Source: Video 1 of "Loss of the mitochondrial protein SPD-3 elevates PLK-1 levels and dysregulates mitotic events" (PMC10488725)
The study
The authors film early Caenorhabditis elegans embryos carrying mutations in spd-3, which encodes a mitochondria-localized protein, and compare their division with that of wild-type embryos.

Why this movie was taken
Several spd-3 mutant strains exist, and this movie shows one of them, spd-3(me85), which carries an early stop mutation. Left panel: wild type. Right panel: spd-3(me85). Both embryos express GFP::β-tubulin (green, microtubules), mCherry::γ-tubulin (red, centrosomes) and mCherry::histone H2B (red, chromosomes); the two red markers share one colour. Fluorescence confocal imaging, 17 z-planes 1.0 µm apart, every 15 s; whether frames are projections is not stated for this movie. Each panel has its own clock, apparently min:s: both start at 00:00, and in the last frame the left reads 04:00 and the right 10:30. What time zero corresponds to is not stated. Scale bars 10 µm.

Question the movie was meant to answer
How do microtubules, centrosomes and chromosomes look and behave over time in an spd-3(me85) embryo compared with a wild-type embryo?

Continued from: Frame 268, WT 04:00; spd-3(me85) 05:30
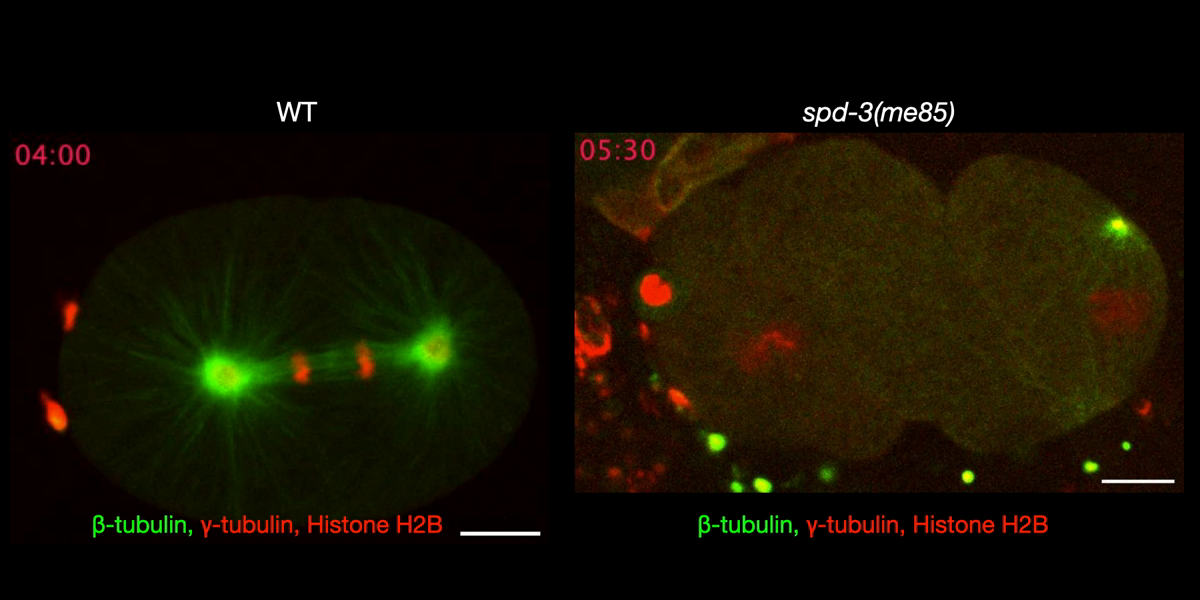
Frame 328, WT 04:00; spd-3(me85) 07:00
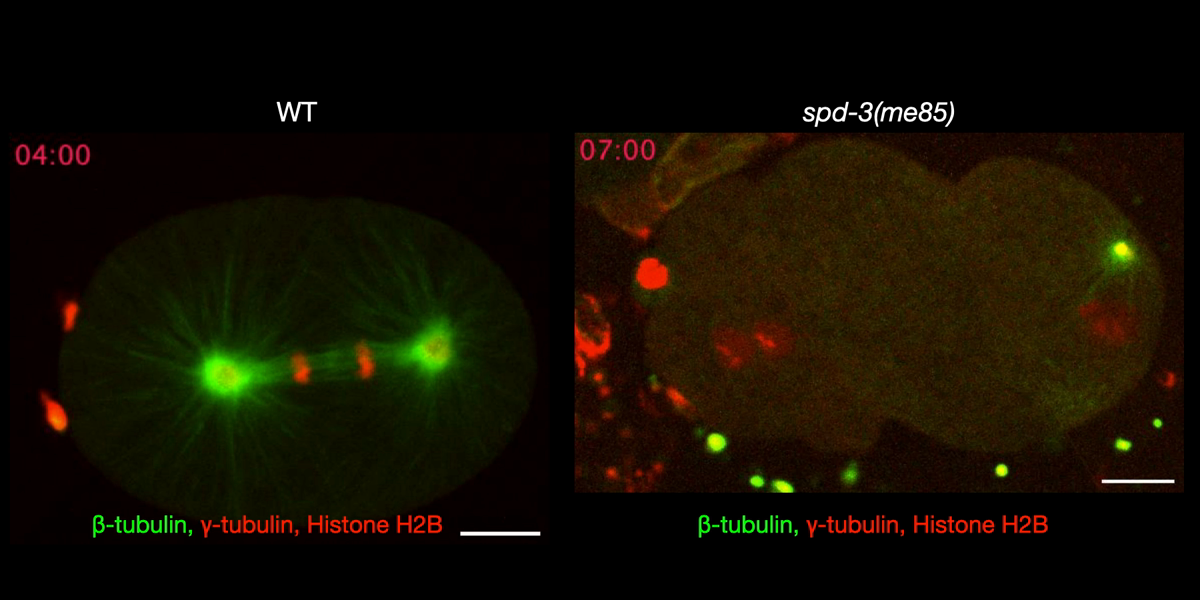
In *spd-3(me85)*, nuclear and centrosome cycles seem to advance toward mitosis, although the pronuclei are still at opposite ends. The maternal chromatin now resolves clearly into two adjoining round nuclei. One keeps its bright thread within a histone haze, while its neighbour stays diffuse until threads appear there by 07:00. Two maternal nuclei would fit faulty meiotic segregation or polar-body extrusion, though meiosis itself is not shown. Instead of approaching the paternal pronucleus, the pair drifts about 2 µm further toward the anterior. The paternal chromatin becomes clumpier, also consistent with prophase condensation.

The upper posterior centrosome moves roughly 3 µm along the cortex toward the paternal pronucleus, reversing its earlier spread, and its γ-tubulin core looks larger and rounder, probably from maturation, although focus could contribute. Its microtubules reach toward the paternal chromatin, but none visibly engage the maternal nuclei. The lower microtubule array stays diffuse.

The upper furrow becomes shallower while the lower one sharpens and shifts anteriorly, so cortical contraction is redistributing without dividing the cell.

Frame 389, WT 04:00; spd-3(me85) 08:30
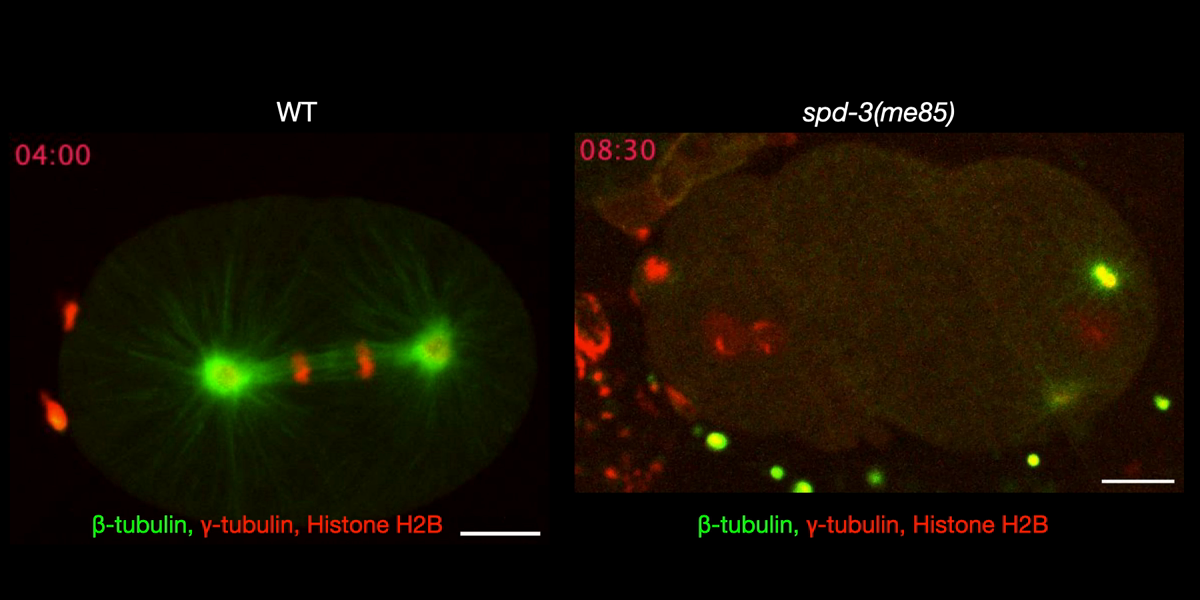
In *spd-3(me85)*, the centrosomes draw in around the paternal chromatin alone, as if preparing a spindle that excludes the maternal set. The upper centrosome moves about 4 µm inward from the posterior cortex, and the paternal pronucleus shifts inward with it by about 2 µm. Meanwhile the lower microtubule array condenses by 08:15–08:30 into a focus with a hint of γ-tubulin, flanking the paternal chromatin roughly 18 µm from its partner. Maturation could gather those microtubules, but the centrosome entering focus is equally plausible.

The upper core resolves into two joined lobes between 07:15 and 07:45, then holds at under 2 µm apart. This could be premature centriole separation, PCM deformation or a change in focus; it is not yet two independent poles.

Both maternal nuclei stay anterior, with curved threads and remaining haze but no visible microtubule engagement, while the paternal chromatin becomes a smaller clump. This supports prophase progression, and both sets still partly exclude tubulin, so nuclear envelope breakdown is not evident. The upper furrow flattens from about 4 to 2 µm deep and the lower one shallows briefly, consistent with transient pseudocleavage rather than cytokinesis.

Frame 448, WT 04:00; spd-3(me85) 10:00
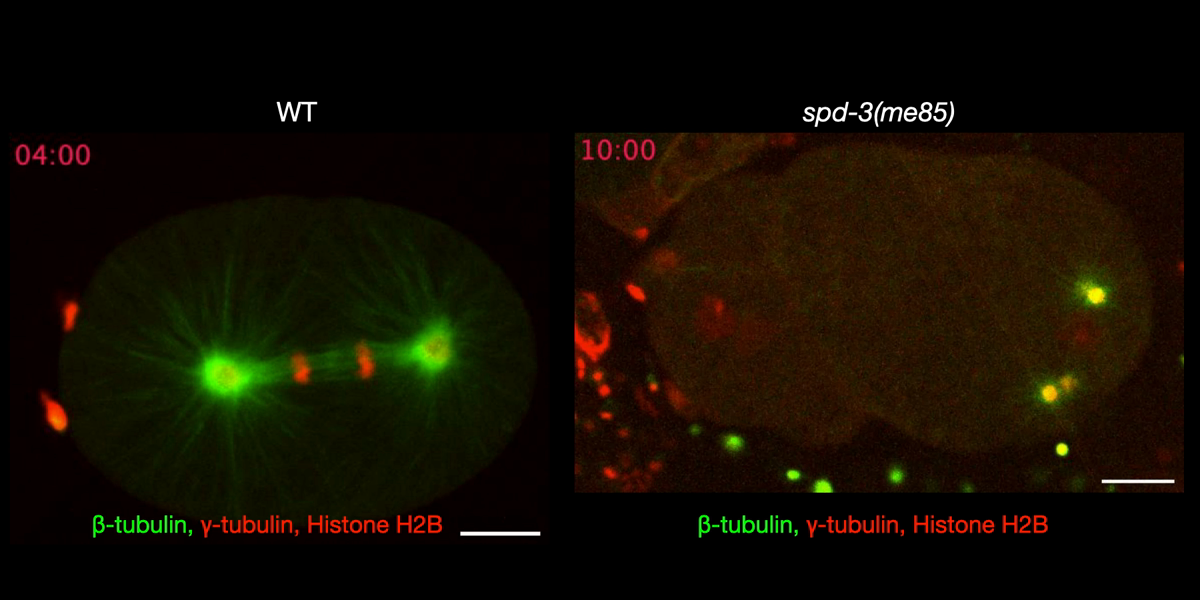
In *spd-3(me85)*, both centrosomes now seem to have a paired organization while flanking only the paternal chromatin. The lower array gains a clear γ-tubulin-like core by 09:15, and a smaller neighbour surrounded by tubulin becomes distinct by 09:30, about 3 µm away. The upper centrosome keeps two lobes until 09:30, then one dims. Finding pairs at both poles makes a one-off PCM distortion less likely. Early centriole separation is possible, as is PCM fragmentation; extra centrosomes are harder to exclude. The upper pair's dimming is probably focal, since the maternal chromatin and a polar body fade together as another polar body appears.

Pole spacing falls from about 18 to 15 µm, mainly as the upper centrosome moves toward the paternal chromatin, but no bipolar spindle has formed. The maternal chromatin stays anterior, while a thin tubulin strand reappears, leading inward from the fading polar body. The upper furrow flattens almost completely by 10:00, while the lower one sharpens again, so pseudocleavage is ending unevenly and without dividing the cell.

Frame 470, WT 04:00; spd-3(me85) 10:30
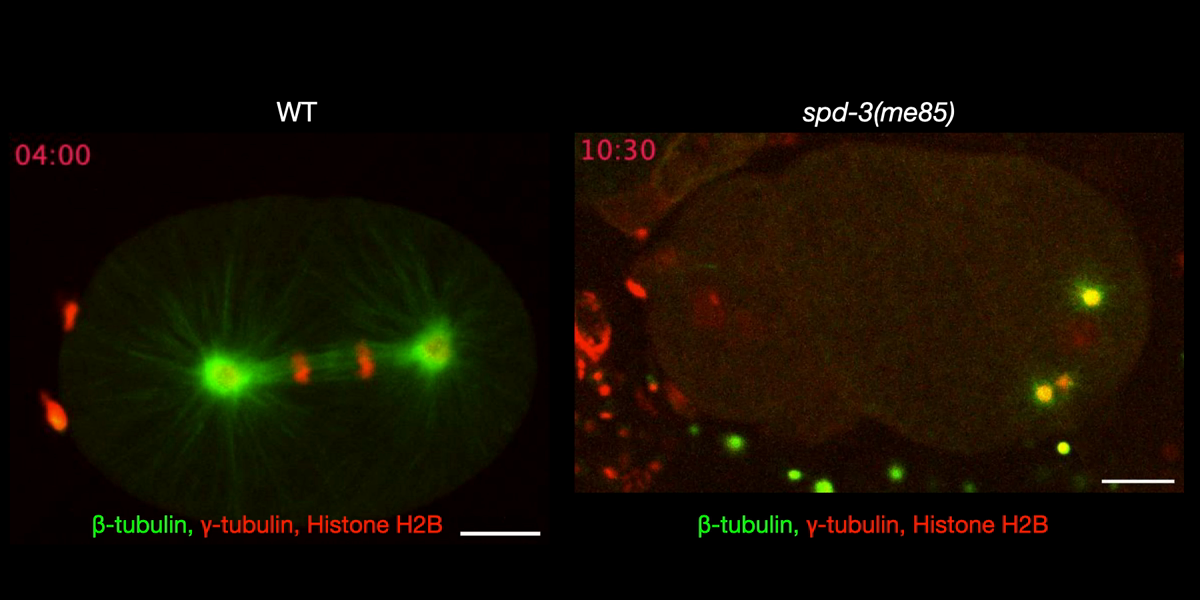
In *spd-3(me85)*, the paternal pronucleus still seems to be in prophase between its two centrosomes, with no spindle assembled when the movie ends. Its histone haze remains rounded around faint brighter chromatin and tubulin is still partly kept out, suggesting the nuclear envelope is still largely a barrier. Pole spacing holds near 15 µm, so the earlier inward movement has slowed; both centrosomes shift anteriorly by less than 1 µm.

The small body beside the lower centrosome stays about 3 µm away and gains mCherry signal while its tubulin falls only slightly. A PCM fragment or split centriole poor in microtubules would fit, as would a focal change. Because histone and γ-tubulin share a channel, stray chromatin cannot be excluded either.

The two maternal nuclei remain anterior, roughly 45–50 µm from the paternal one, so the pronuclei never meet in this recording. Weak dynein-driven transport is a plausible cause, perhaps through impaired mitochondrial function: in the germline, *spd-3(me85)*, dynein knockdown and blocked respiration all reduce motor-driven movement on the nuclear envelope (PMC3649994). Neither dynein nor respiration is measured here. Whether this zygote later divides is not shown.

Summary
The one-cell embryo must unite its pronuclei, place centrosomes on either side of them, and build one spindle. Dynein is known from other work to drive much of this (PMC5552355).

The wild-type zygote starts with its chromosomes already between two centrosomes. Tubulin floods the nuclear region by 00:30 as the envelope opens. Chromosomes congress by about 01:30 and form a tight plate by 02:00–02:45. Sister chromatids separate from 03:00. Between 03:00 and 04:00 pole spacing grows from about 20 to 27 µm as the sets move to about 8 µm apart, so spindle elongation accounts for nearly all the separation, while the posterior pole swings across the axis, probably under cortical pulling.

The *spd-3(me85)* zygote starts earlier, with pronuclei at opposite ends and separated centrosomes at the posterior cortex. The centrosomes first spread from about 20 to 24 µm apart (00:00–02:15). Later they close in around the paternal pronucleus alone, to about 15 µm by 10:00. The pronuclei never meet. Maternal chromatin is two bodies by 01:30 and two clear nuclei by 07:00, with threads that suggest prophase condensation. A pseudocleavage furrow deepens to almost 7 µm at 04:00, then flattens without dividing the cell. At 10:30 there is no spindle, and nuclear envelope breakdown is not evident.

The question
The movie answers partly. In wild type, centrosomes flank the chromosomes at 00:00, and a bipolar spindle aligns and separates them (01:30, 03:45, 04:00). In *spd-3(me85)*, both centrosomes nucleate microtubules, but they lie far apart at the posterior cortex (00:00, 01:30), and maternal and paternal chromatin stay apart through 10:30. Microtubules never visibly engage the maternal nuclei (07:00, 10:30). Pronuclear migration therefore fails over this recording.

Spindle behaviour cannot be compared: wild type skips migration, the mutant stops before spindle assembly, and clocks are not aligned. One embryo per genotype, uncertain focus and a steady loss of overall tubulin signal in the mutant, probably bleaching, also limit the conclusion. Dynein and mitochondrial function are not measured.

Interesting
1. Two maternal nuclei lie near persistent anterior tubulin strands, which point to a polar-body-like histone body (01:30, 03:45, 05:30, 07:00). Meiotic segregation or polar-body extrusion may have failed, leaving a meiotic spindle remnant. Poor homolog pairing in *spd-3(me85)* oocytes, with up to twelve separate chromosome bodies instead of six (PMC3649994), makes missegregation plausible. The two nuclei are fairly clear; the cause is uncertain. Film meiosis from ovulation and count chromosomes and polar bodies.

2. The centrosomes spread early, then move inward with the paternal pronucleus (05:30–10:00), while the maternal nuclei drift further toward the anterior. Some centrosome-positioning force may survive while maternal capture fails, perhaps because microtubules reach too short a distance or dynein is weak. Because centrosome separation itself needs dynein in other work (PMC5552355), complete dynein loss is unlikely. Confidence is moderate for the movement, low for the cause. Track labelled dynein and growing microtubule ends, and partially deplete dynein in wild type for comparison.

3. A small mCherry-positive body lies about 3 µm from the lower centrosome (09:30–10:30), and the upper core was transiently two-lobed. Early centriole separation, PCM fragmentation or, for the small body, stray chromatin could explain this. Confidence is low because the markers share a channel. Image SAS-4, γ-tubulin and histone in separate colours, in full z-stacks.

